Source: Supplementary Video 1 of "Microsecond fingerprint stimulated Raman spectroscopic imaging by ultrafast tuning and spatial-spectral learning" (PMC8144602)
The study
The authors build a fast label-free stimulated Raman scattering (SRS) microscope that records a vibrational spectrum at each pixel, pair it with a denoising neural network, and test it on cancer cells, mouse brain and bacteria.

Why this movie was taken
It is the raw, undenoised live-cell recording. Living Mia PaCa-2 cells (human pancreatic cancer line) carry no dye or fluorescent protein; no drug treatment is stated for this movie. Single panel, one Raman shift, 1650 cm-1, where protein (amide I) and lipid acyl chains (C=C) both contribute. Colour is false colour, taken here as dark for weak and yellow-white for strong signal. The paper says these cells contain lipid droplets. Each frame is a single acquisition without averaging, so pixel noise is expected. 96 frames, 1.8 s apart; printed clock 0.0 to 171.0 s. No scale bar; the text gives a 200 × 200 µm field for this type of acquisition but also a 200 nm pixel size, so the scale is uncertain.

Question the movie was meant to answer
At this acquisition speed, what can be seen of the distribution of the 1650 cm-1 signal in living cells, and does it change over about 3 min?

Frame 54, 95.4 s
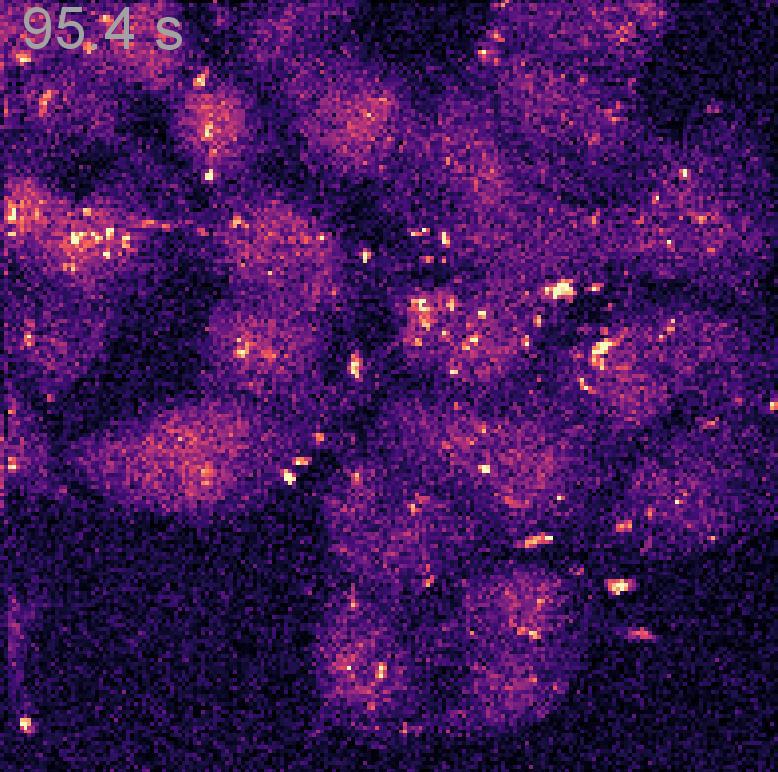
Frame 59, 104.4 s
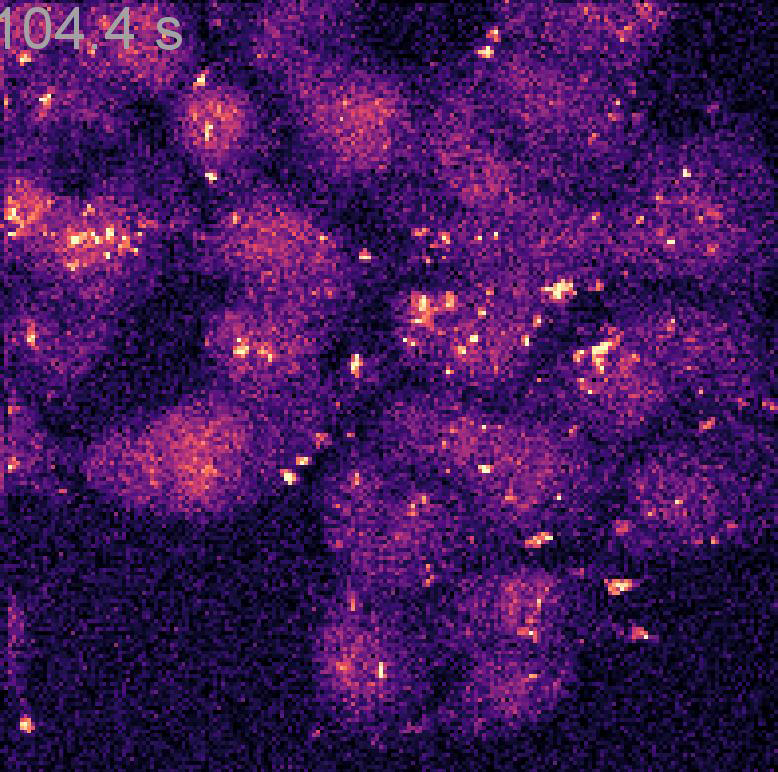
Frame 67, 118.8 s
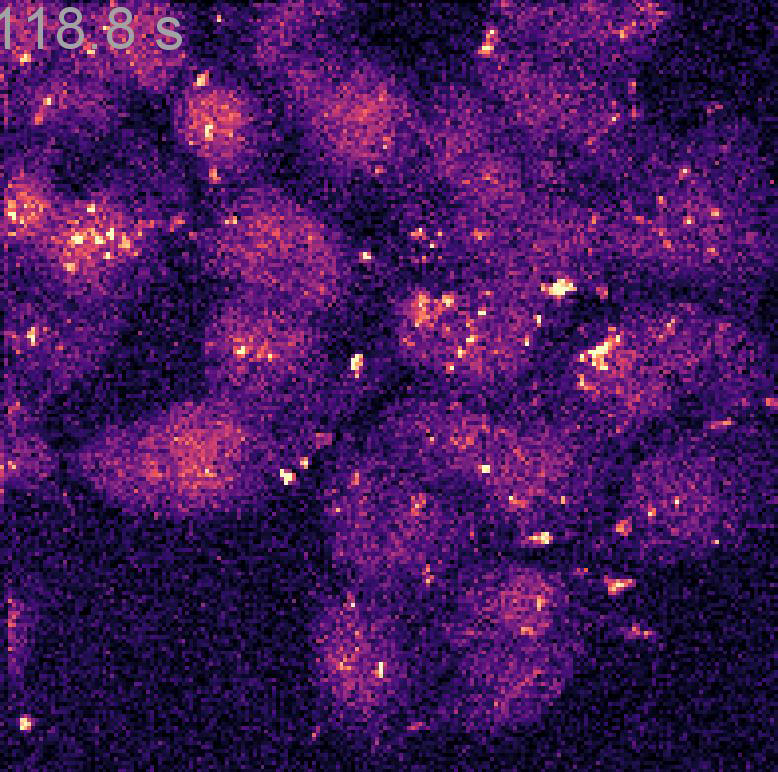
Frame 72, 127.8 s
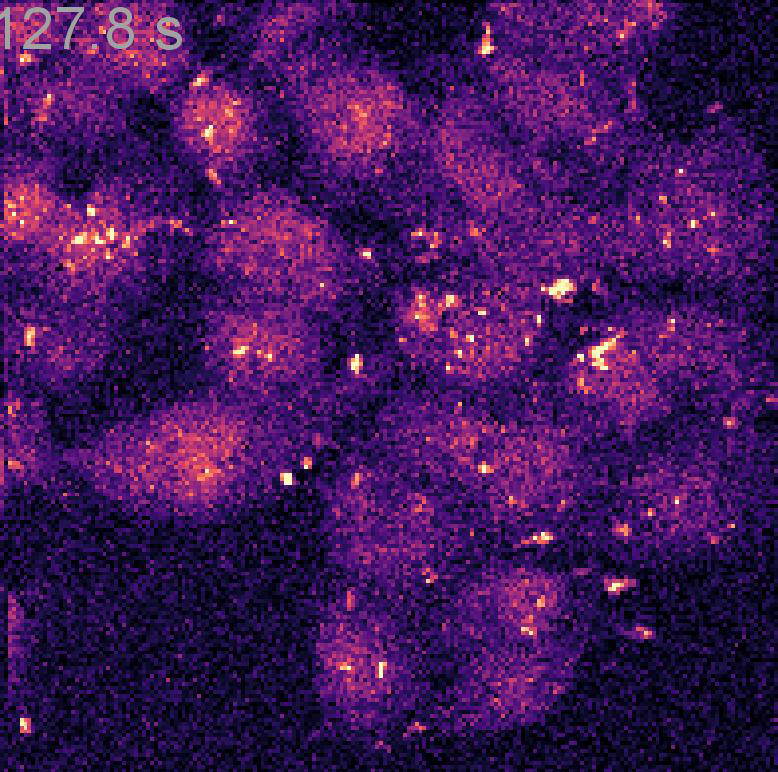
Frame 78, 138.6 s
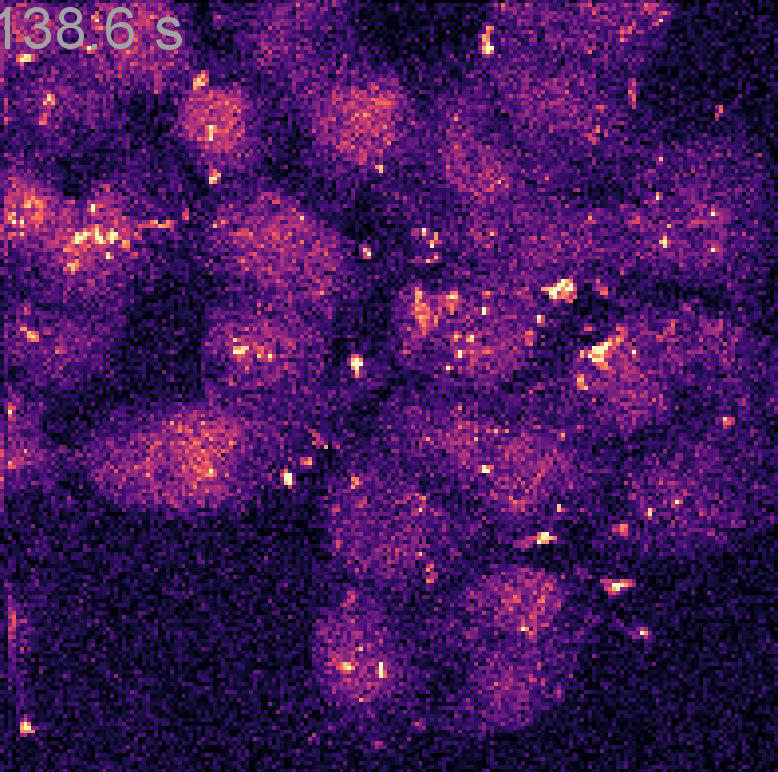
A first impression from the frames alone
A cell-spanning beaded line shortens into a bright bar at one end. Frames: around frames 54-55 the line reaches almost to the neighbouring cell. In frames 68-74 it is arched and beaded. By frames 77-83 only a short segment attached to the left cell remains, and this becomes a bright, straight bar by frame 96. Nearby gap spots keep their sharpness, so one shared focal shift is a poor explanation. Established: tunnelling nanotubes and retraction fibres are thin cell extensions, and nanotubes can carry lipid droplets in other cells (PMC4476149). Inference: the extension may have detached and recoiled, pulling its lipid-rich content to the base, or beads may have been carried to the base along a lasting tube. Shortening together with local brightening fits collection of existing material better than synthesis. Local tilting of the line into the focal plane, or a response to repeated laser exposure, is also possible.

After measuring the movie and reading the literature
Fat droplets gather into a bright bar
At the thin edge of one living pancreatic cancer cell a row of fat-rich spots brightens into a bar about 5 µm long, most likely by ordinary droplet rearrangement with some change of focus, and nothing shows a cell-to-cell thread snapping back.

The left-hand cell carries a packed cluster of lipid-rich spots, and a row of such spots points toward its neighbour. The first reader saw this row shorten after frame 54 into a bright bar and suggested a thin extension that had snapped back.

First, what cannot be tested or came out against any transport story. There is one optical plane, one cell pair and one event; the four companion movies are the same recording, so there is no repeat. Signal is not conserved: bar plus distal zone gains 31-46%, and the adjoining cluster shows no matching loss. Of 11 tracked spots in the line region, two move inward by 3 pixels or more, one drifts outward earlier, and only one of the two inward beads is followed into the bar.

The bar itself is real. Its background-subtracted raw signal rises 42% between frames 57-72 and 81-96, while nearby dim cytoplasm, gap and the neighbour's nucleus change by 3-4%, and drift is sub-pixel. It is prominent in the fatty-acid map and mostly dark or mottled in the protein map, as droplets are. Such a rise is uncommon but not unique: 2 of 26 non-overlapping droplet-rich windows, the bar included.

The gap-crossing thread does not hold. Dim cytoplasm of the left cell extends to about x = 47, and the spots lie in it or along its lower edge; only about 2 µm is dark between the cells. At frame 54 the farthest spot is detached from the line. The row reaches nearly as far in frames 3-20, fades, extends at 52-54, fades and extends again. A spot remains beyond the bar's tip to the end.

The best reading is droplet rearrangement in thin peripheral cytoplasm (about 0.6), with local tilt into focus the main rival (about 0.28). A z-stack would separate them. Recoil of a nanotube is unlikely (about 0.04). Motors, microtubules and laser effects are untested.

The paper says that droplets in these cells are highly dynamic, and Fig. 2h, by eye part of this same field, circles droplets that smear on averaging. It excludes this line. Directed, microtubule-sensitive droplet motion has been tracked by SRS in other cells (PMC13400741); droplets in true nanotubes are also known (PMC4476149). What remains is one modest case of a known behaviour.

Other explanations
1. Droplets, or part of the lobe edge, tilting or moving into focus: about 0.28 as the main cause, and a likely contributor. For: non-conserved signal with no loss from the cluster; spots appear and vanish in 1-3 frames (neighbour's bead gone at frame 86). Against: a whole-field focus shift is excluded by lobe, gap and nucleus controls of 3-4%; inward tracks exist. Local tilt cannot be excluded.

2. Detached nanotube or retraction fibre recoiling: about 0.04. For: straight, beaded, briefly arched line. Against: mostly in or on cytoplasm, no continuous bridge, reach goes in and out, a distal spot stays outside the bar, slow bead-by-bead motion.

3. Beads carried along a persistent thin tube: about 0.05. For: two inward beads. Against: no tube is visible; one below the noise is not excluded.

4. Noise, drift, clipping, scaling or network artefact: below 0.03 for the bar. It is in the raw movie, with sub-pixel drift and stable frame mean.

5. Laser response: not testable. Authors report no blebbing and power far below damage threshold.

6. New lipid synthesis: unlikely in about 1 min (established knowledge), not tested.

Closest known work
Nearest opened: PMC13400741. SRS 3D tracking of droplets in live cells (HeLa among them): directed, Brownian-like and confined states, directed runs sensitive to microtubule disruption. Same: label-free droplet motion. Differs: cell line, 3D tracking, perturbation. Left as new here: only one droplet row brightening into a bar in one Mia PaCa-2 cell.

PMC8144602 (opened, source): same recording; reports droplet motion and motion smear generally, not this bar.

PMC4476149 (opened): lipid droplets in tunnelling nanotubes of HMEC-1 cells, by dyes and CARS. Same: lipid beads on an apparent line between cells. Differs: thin bridges over 10 µm lasting hours; here mostly cytoplasm and a 2 µm cleft.

PMC4446796 (opened, passages): droplets move both ways on microtubules and redistribute between cell centre and periphery; no bar.

PMC13247071 (opened, passages): label-free snapping of keratocyte nanotubes; no such break is seen here.

PMC3692517 (search abstract only): droplet clustering and dispersion, clusters near the microtubule organising centre.

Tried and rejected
Monotonic retraction: rejected by the reach trace. Signal conservation: fails with bar + distal (+31 to +46%) and is not rescued by adding the cluster, which shows no matching loss. Cluster as main source: not supported. General inward flow: not supported, 2 of 11 tracks. Uniqueness: a rise as large in 4.7% of 86 partly overlapping windows and 2 of 26 non-overlapping ones including the bar. Fast movement of spots is not rare in the field: 17 of 284 tracks have net displacement of 4 px or more. Whole-field focus, drift, scaling: rejected. Denoised and unmixed movies as independent evidence: rejected, same raw frames; cholesterol map too variable to use.

